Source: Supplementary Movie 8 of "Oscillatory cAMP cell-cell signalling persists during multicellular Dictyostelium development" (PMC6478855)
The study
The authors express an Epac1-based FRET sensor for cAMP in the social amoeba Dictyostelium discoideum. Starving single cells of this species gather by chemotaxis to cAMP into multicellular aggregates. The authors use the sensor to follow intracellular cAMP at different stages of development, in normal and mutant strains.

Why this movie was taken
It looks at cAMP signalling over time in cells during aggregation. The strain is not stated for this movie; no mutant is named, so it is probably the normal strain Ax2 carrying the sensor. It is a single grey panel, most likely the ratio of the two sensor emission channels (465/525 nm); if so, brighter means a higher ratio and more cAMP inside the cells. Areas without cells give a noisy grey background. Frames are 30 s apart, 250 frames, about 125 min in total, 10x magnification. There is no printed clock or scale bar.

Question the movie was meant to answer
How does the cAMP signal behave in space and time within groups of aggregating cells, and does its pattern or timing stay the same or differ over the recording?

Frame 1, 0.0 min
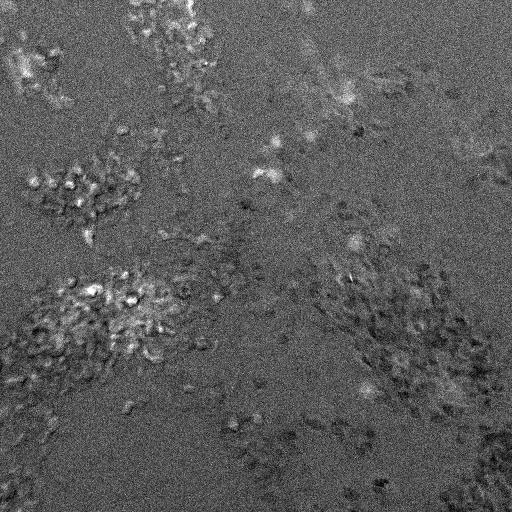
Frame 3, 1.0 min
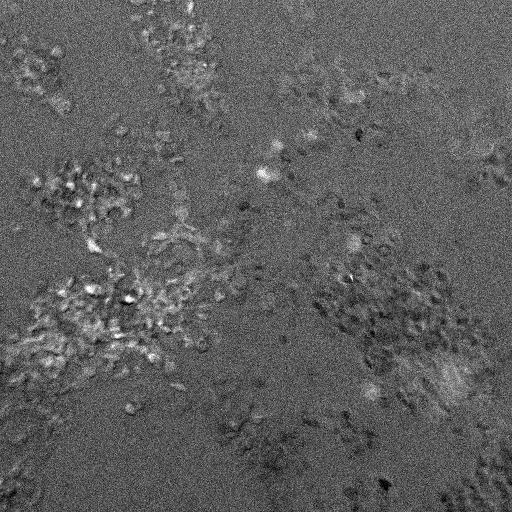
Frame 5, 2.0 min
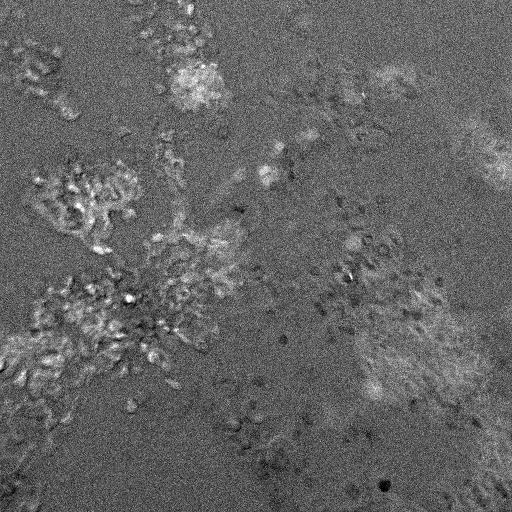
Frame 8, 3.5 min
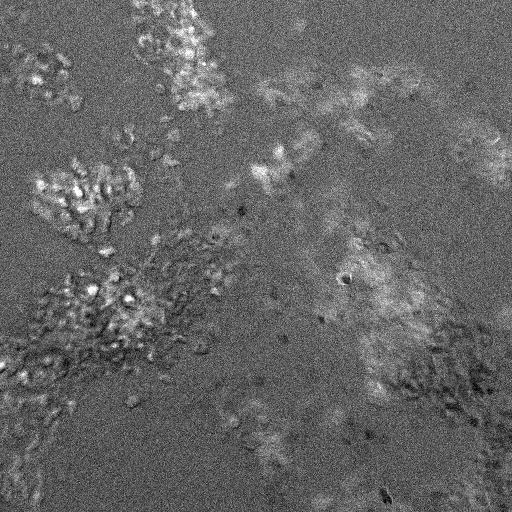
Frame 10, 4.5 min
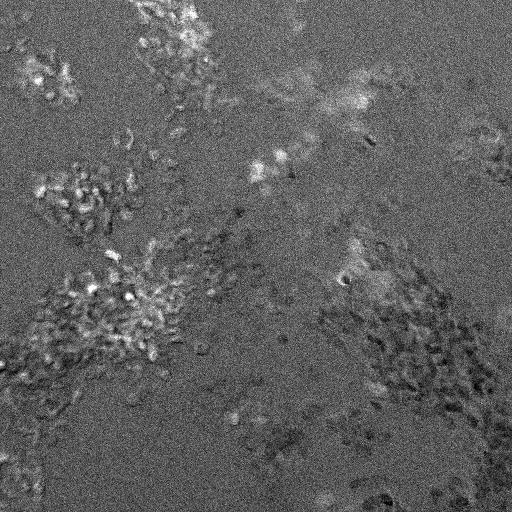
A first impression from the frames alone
Final rotation period ranks with how long each circuit has existed, as well as with mound size. Seen: rotation began in the order left (from the start), across gap (from about 27 to 40 min), top (about 58 to 62 min), far right (after about 81 min). Final periods follow the same order: about 3.6, 2.9, 2.6 and 1.6 min. Three of the four circuits lengthen late on, and the left kymograph stripes widen after about 90 min although the mound does not grow. Size alone fits less well: the top mound is much smaller than the across-gap mound but turns only slightly faster, while the top and far right mounds look similar in width yet differ strongly (the latter is cut by the view). Inference: circuits may start fast and slow with age through changing adaptation, phosphodiesterase activity or a growing core. The left period also varied earlier, so ageing is not a simple monotonic rule.

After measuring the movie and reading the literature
Wave-rotation speed in four mounds, age versus size
In four neighbouring slime-mould mounds the cAMP wave that began circling earliest ends up turning slowest, but the mounds rank the same way by size, and two of the four circuits sped up for long stretches after they began, so this movie does not show that a circuit slows because it gets old.

The movie shows four groups of starving Dictyostelium cells compacting into mounds, in each of which a wave of cAMP comes to circle. The first reader proposed that circuits slow with age, because final periods rank with onset order. The tests that would decide this, changing size without age or counting many mounds, cannot be run on these movies, so every cause below is inferred.

The ranking is real in 4 of 4 mounds: 3.6 min (left), 2.8 (across gap), 2.6 (top), 1.6 (far right). Rotation began at ~0-17, ~25-30, ~60-65 and ~80-85 min. Far right is least secure: cut by the frame, sampled at about three frames per turn with aliasing untested, and still carrying a ~4.7 min rhythm.

The reading does not hold. Size ranks identically: final diameters are 118, 108, 72 and 54 px, and far right is clearly smaller than top. Period correlates with age at 0.95 and with diameter at 0.92, but age and diameter correlate at 0.98 with n=4. Size alone is incomplete too: gap is far larger than top yet only slightly slower, and three mounds shrink while slowing.

History speaks against simple ageing. Left sped up from 3.7 to 2.6 min in its first 45 min and again from 3.8 to 2.7 between 66 and 78 min; gap went from 2.4 to 2.0 and stayed there until ~82 min. Only far right, and top for its first 15 min, behave as proposed. At 75 min, 76- and 12-min-old circuits both ran at 2.9 min and a 46-min-old one at 2.0.

After ~85 min, 3 of 4 mounds slow together at 0.015-0.021 min per min despite different ages; top does not. Developmental tightening fits, but this follows a probable refocus and ~2.5 min pause at frame 168/169, and temperature strongly affects period (Fig. 2d). A handling effect is not excluded, though top argues against it. In Movie 2 one aggregate kept speeding up.

The source paper plots pooled periods, ~3.5 min in mounds and ~4.5 in tight mounds, and I found no comparison of individual mounds. The nearest paper reports rotating waves at 2.5 min in loose mounds and 4.7 min in tight mounds (PMC6345914). Another shows circuits speeding with age (PMC10027319). None of five other movies opened has comparable mounds.

My reading: known stage-dependent changes plus differences in size or state between mounds (about 55%).

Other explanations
1. Circuit ageing (the reader's idea). For: final ranks in 4 of 4; three circuits slow late; far right slows from its onset, and top does for its first ~15 min. Against: left and gap sped up or stayed flat for long periods; top has no trend over its last 30 min; no ranking by age at 75 min. About 10%.
2. Mound size or path length alone. For: final ranks, r=0.92. Against: within left, gap and far right, diameter falls while period rises. About 10% as sole cause; may contribute to differences between mounds.
3. Growing unexcitable core. For: dark centre and bright rim in the late left mound. Core not measured. About 10%; could be how stage acts.
4. Handling or temperature change at the refocus. For: the parallel slowing of 3 mounds follows the break at 168/169 (gap was flat and left was speeding up before it), and temperature strongly changes period in Ax2 (Fig. 2d). Against: top does not slow; periods change in opposite directions across the break (left 2.88->3.03, gap 2.00->2.17, top 2.77->2.54), so a changed frame interval fails. About 15% for the late slowing; it does not explain the ranking.

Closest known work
Nearest: PMC6345914 (opened at keyword passages): rotating cAMP waves in loose mounds; period 5.6 -> 2.5 -> 4.7 min from aggregation to loose to tight mound. Same: speeding on entering rotation, slowing as mounds tighten. Differs: pooled means; the passages read do not compare neighbouring mounds by onset or size. Left as new: four mounds in one field, each with its own period (1.6-3.6 min), 3 of 4 slowing at similar rates.
PMC10027319 (opened): spiral rotation 5.5->3.5 min with core contraction; agarose blocks pinning the core do not stop the speeding; one- to three-armed transition keeps wave period. Same: circuit history linked to period. Differs: circuits speed up with age, opposite to the reader's rule.
PMC6408547 (search abstract only): model in which centre frequency depends on cell density. Siegert & Weijer 1995, spiral and concentric waves in mounds: seen only in a reference list, not found by search, so the true nearest result may be unread.

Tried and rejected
Fixed-centre rings mislead when the rotation centre moves (gap, 42-95 min), so singularities were also tracked. Windows spanning frame 168 mix two sides of a recording break, so periods were re-estimated separately before and after it; this removed a slight negative slope in top and raised the left slope from 0.011 to 0.021. Before the break, far right has no rotation in the chosen band and its value pins at the band edge; not used. Treating left as a circuit re-created at ~60 min: extra singularities and brief winding of ~+2 appear, but one + track persists, so rejected. regA- modal result sat at the low-frequency limit and Movie 9's spectrum is unstable; neither used.

